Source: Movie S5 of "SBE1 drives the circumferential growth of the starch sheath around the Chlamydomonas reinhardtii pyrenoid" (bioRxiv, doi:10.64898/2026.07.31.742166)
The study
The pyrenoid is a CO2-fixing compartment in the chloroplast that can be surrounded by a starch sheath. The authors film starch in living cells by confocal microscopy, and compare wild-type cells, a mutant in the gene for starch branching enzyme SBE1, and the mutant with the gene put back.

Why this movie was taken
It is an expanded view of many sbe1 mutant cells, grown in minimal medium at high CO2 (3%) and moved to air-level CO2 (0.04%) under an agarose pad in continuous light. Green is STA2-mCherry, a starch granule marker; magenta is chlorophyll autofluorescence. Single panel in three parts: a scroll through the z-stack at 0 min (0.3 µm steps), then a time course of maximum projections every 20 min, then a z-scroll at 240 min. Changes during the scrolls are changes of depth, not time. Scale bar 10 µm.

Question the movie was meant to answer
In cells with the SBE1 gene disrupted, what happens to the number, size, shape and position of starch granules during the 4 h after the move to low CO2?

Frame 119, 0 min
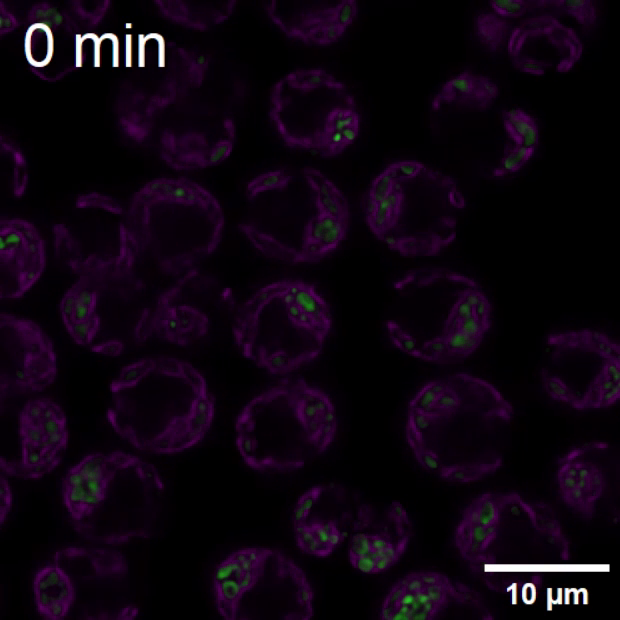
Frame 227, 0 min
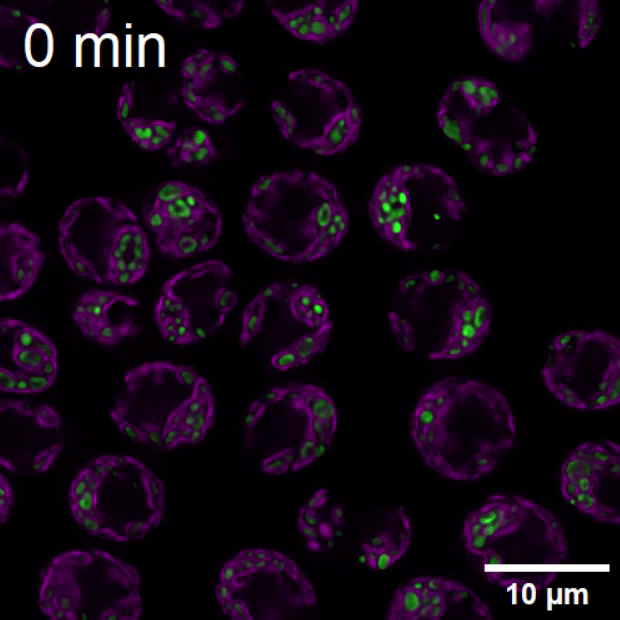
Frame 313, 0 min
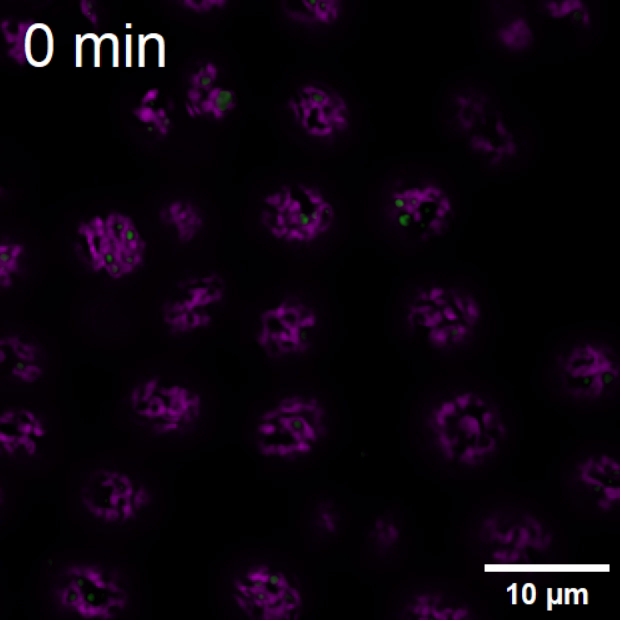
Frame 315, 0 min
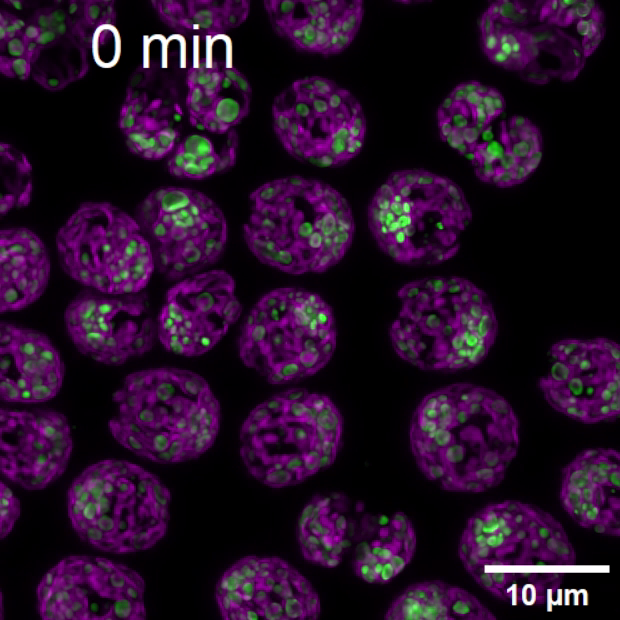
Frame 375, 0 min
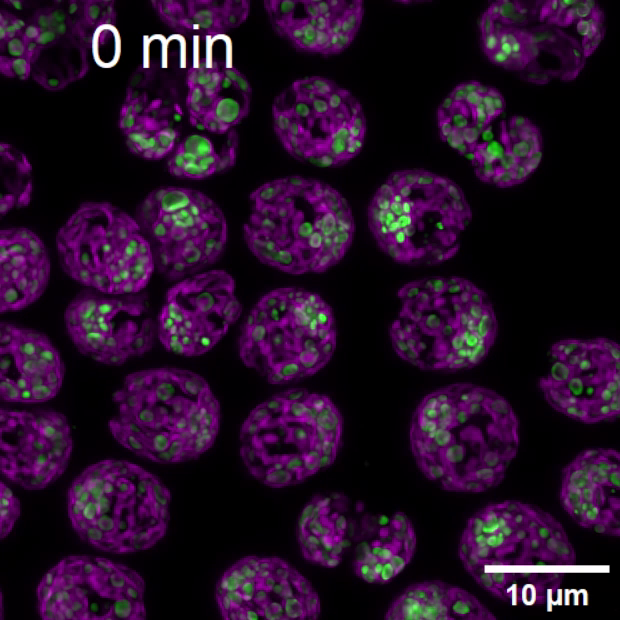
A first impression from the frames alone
An outsized granule keeps one STA2-rich, flattened face toward the probable pyrenoid for 4 h. At 0 min this granule already has a bright, nearly straight edge on the side facing the basal grains and a fainter rim elsewhere. The same bright bar is seen in projections throughout, and at 240 min it is a shared wall between the granule's dim core and the dark centre of a starch ring. STA2 may be concentrated on the pyrenoid-facing side, or that face may be where starch is being added or pressed flat. Such polarity would suggest that the pyrenoid surface influences local starch synthesis even in a badly shaped grain. An alternative is a septum of starch dividing one pyrenoid into two compartments.

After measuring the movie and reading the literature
Big starch granule, bright face toward the pyrenoid
In one sbe1 mutant alga, one unusually large starch body has a band of the starch enzyme STA2, about three to eight times brighter than its opposite wall, on the flat side facing the probable pyrenoid for four hours, but most other granules do not clearly show this and its cause was not tested.

What could not be tested comes first. There is no Rubisco marker, second starch label or pulse of new STA2, so the pyrenoid's identity, the unity of the bright body and the place of growth are inferences. The finding rests on one body in one cell.

In sbe1 cells, starch beside the pyrenoid stays as rounded grains. In one cell an outsized D-shaped body lies at the chloroplast base, with a thin STA2 rim round a dim core. Its flat side, toward the basal grains, carries a strong STA2 bar. This is seen clearly: in single slices at 0 min the bar is 3.0-5.6 times the opposite rim, and in projections 3.2-4.0 times at 11 of 13 time points. At 240 min it separates the dim core from the dark lumen of a starch ring.

A septum within one pyrenoid is less likely. At 240 min 17 of 18 lumens have core/rim STA2 at or below 0.09, against 0.17-0.27 in this core. But some lumens at 0 min reach 0.25, most other granules are brighter inside than this one, and chlorophyll does not separate the classes. A separate plate against the large granule would look almost the same, because the bar is 0.40-0.52 µm wide in slices. Denoising and deconvolution make the ratios approximate.

It is not shown to be a rule. One other granule has a clean cap (2.64 times), untracked and with no evident cap in that cell at 240 min. A large granule beside another cluster has an even rim, another has ratio 1.01, and 8 of 33 survey entries are below 1. The remaining 25 include the target twice, duplicates, mis-hits and neighbour light. The large granule in Fig. 4E-I has no bar. Neither S6 nor S7 shows the same structure; one wild-type plate in S7 is brighter on its inner side, only 1.1-1.4 times the opposite wall at 240 min.

Local growth is not supported: the bar is present at the first time point, after high CO2, and changes little. In Arabidopsis, GBSS makes amylose inside granules, and rapid growth is less evident on abutting faces.

The paper reports granule shape and SBE1 at the matrix-starch interface, not STA2 within a granule; its sbe1 EM includes flat faces on the matrix. SAGA1 and SAGA2 already mark this interface. What remains new is one sided granule, or one granule plus a plate. The image is sound; its cause and generality are open.

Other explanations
1. Two bodies: a sheath-type plate or flat grain wedged between a large granule and the pyrenoid (33%). For: bar width in slices is near the resolution limit, so a seam would not be resolved; some small pyrenoid-side grains are similarly bright; the S7 wild-type plate looks like this. Against: no double line seen, and one outline. Not excluded by any test.
2. Starch septum across one pyrenoid, or two pyrenoids sharing a plate (17%). For: chlorophyll ranges overlap, the core is dimmer than most other granules, and some 0 min lumens reach the same core/rim value. Against: 17 of 18 lumens at 240 min are at or below 0.09, target 0.17-0.27; the D-shaped body is already complete at 0 min while the grains below are scattered.
3. Processing or optical artefact (5%). Denoise.ai, 3D deconvolution and contrast setting were applied to time-course images and can exaggerate ratios. Against: seen in two separate stacks and in every fitted time point, while other rims in the same images are even.
4. Bleaching: cannot be the origin within the movie, since the bar is brightest at 0 min.

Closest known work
Nearest opened: PMC13167743 (keyword passages). Same: SAGA1 and SAGA2 sit at the pyrenoid matrix-starch interface, so that side of starch is already known to be special; STA2-Venus marks the sheath. Left as new: unequal STA2 between two sides of one granule, in one sbe1 cell.
PMC8626487 (opened, keyword passages): Arabidopsis granules grow anisotropically, mainly at margins; rapid growth is less evident on abutting flat faces; GBSS makes amylose inside the granule. It concerns growth, not GBSS protein position, and argues against equating a STA2-bright flat face with a growth face.
PMC13484568 (the source preprint, read from the supplied PDF): SBE1 at the interface; STA2 sidedness not reported.
PMC10823261 and PMC4339375: abstract openings only; starch at proto-pyrenoids, and GBSS targeting by PTST; nothing on sidedness in what was shown.

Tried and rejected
S5 survey of near/far rim ratio: above 1 in 12 of 16 entries at 0 min (median 1.29) and 13 of 17 at 240 min (median 1.35), including the target in both. Excluding it: 11 of 15 and 12 of 16. Below 1: 4 of 16 (0.79-0.97) and 4 of 17 (0.50-0.87). Not used as proof: the gallery shows duplicates, mis-hits between separate grains, and neighbour light that favours the near side. Ratio 2 or more in 3 of 16 and 4 of 17 entries; of these, besides the target, only x230 y591 shows a clean single cap by eye.
Rim-harmonic scan: target 0.55-0.86 in the slices listed, but lumens and clusters can score as high, so amplitude alone is not specific.
Chlorophyll as a pyrenoid test: overlapping, inconclusive. First bar tracker failed.

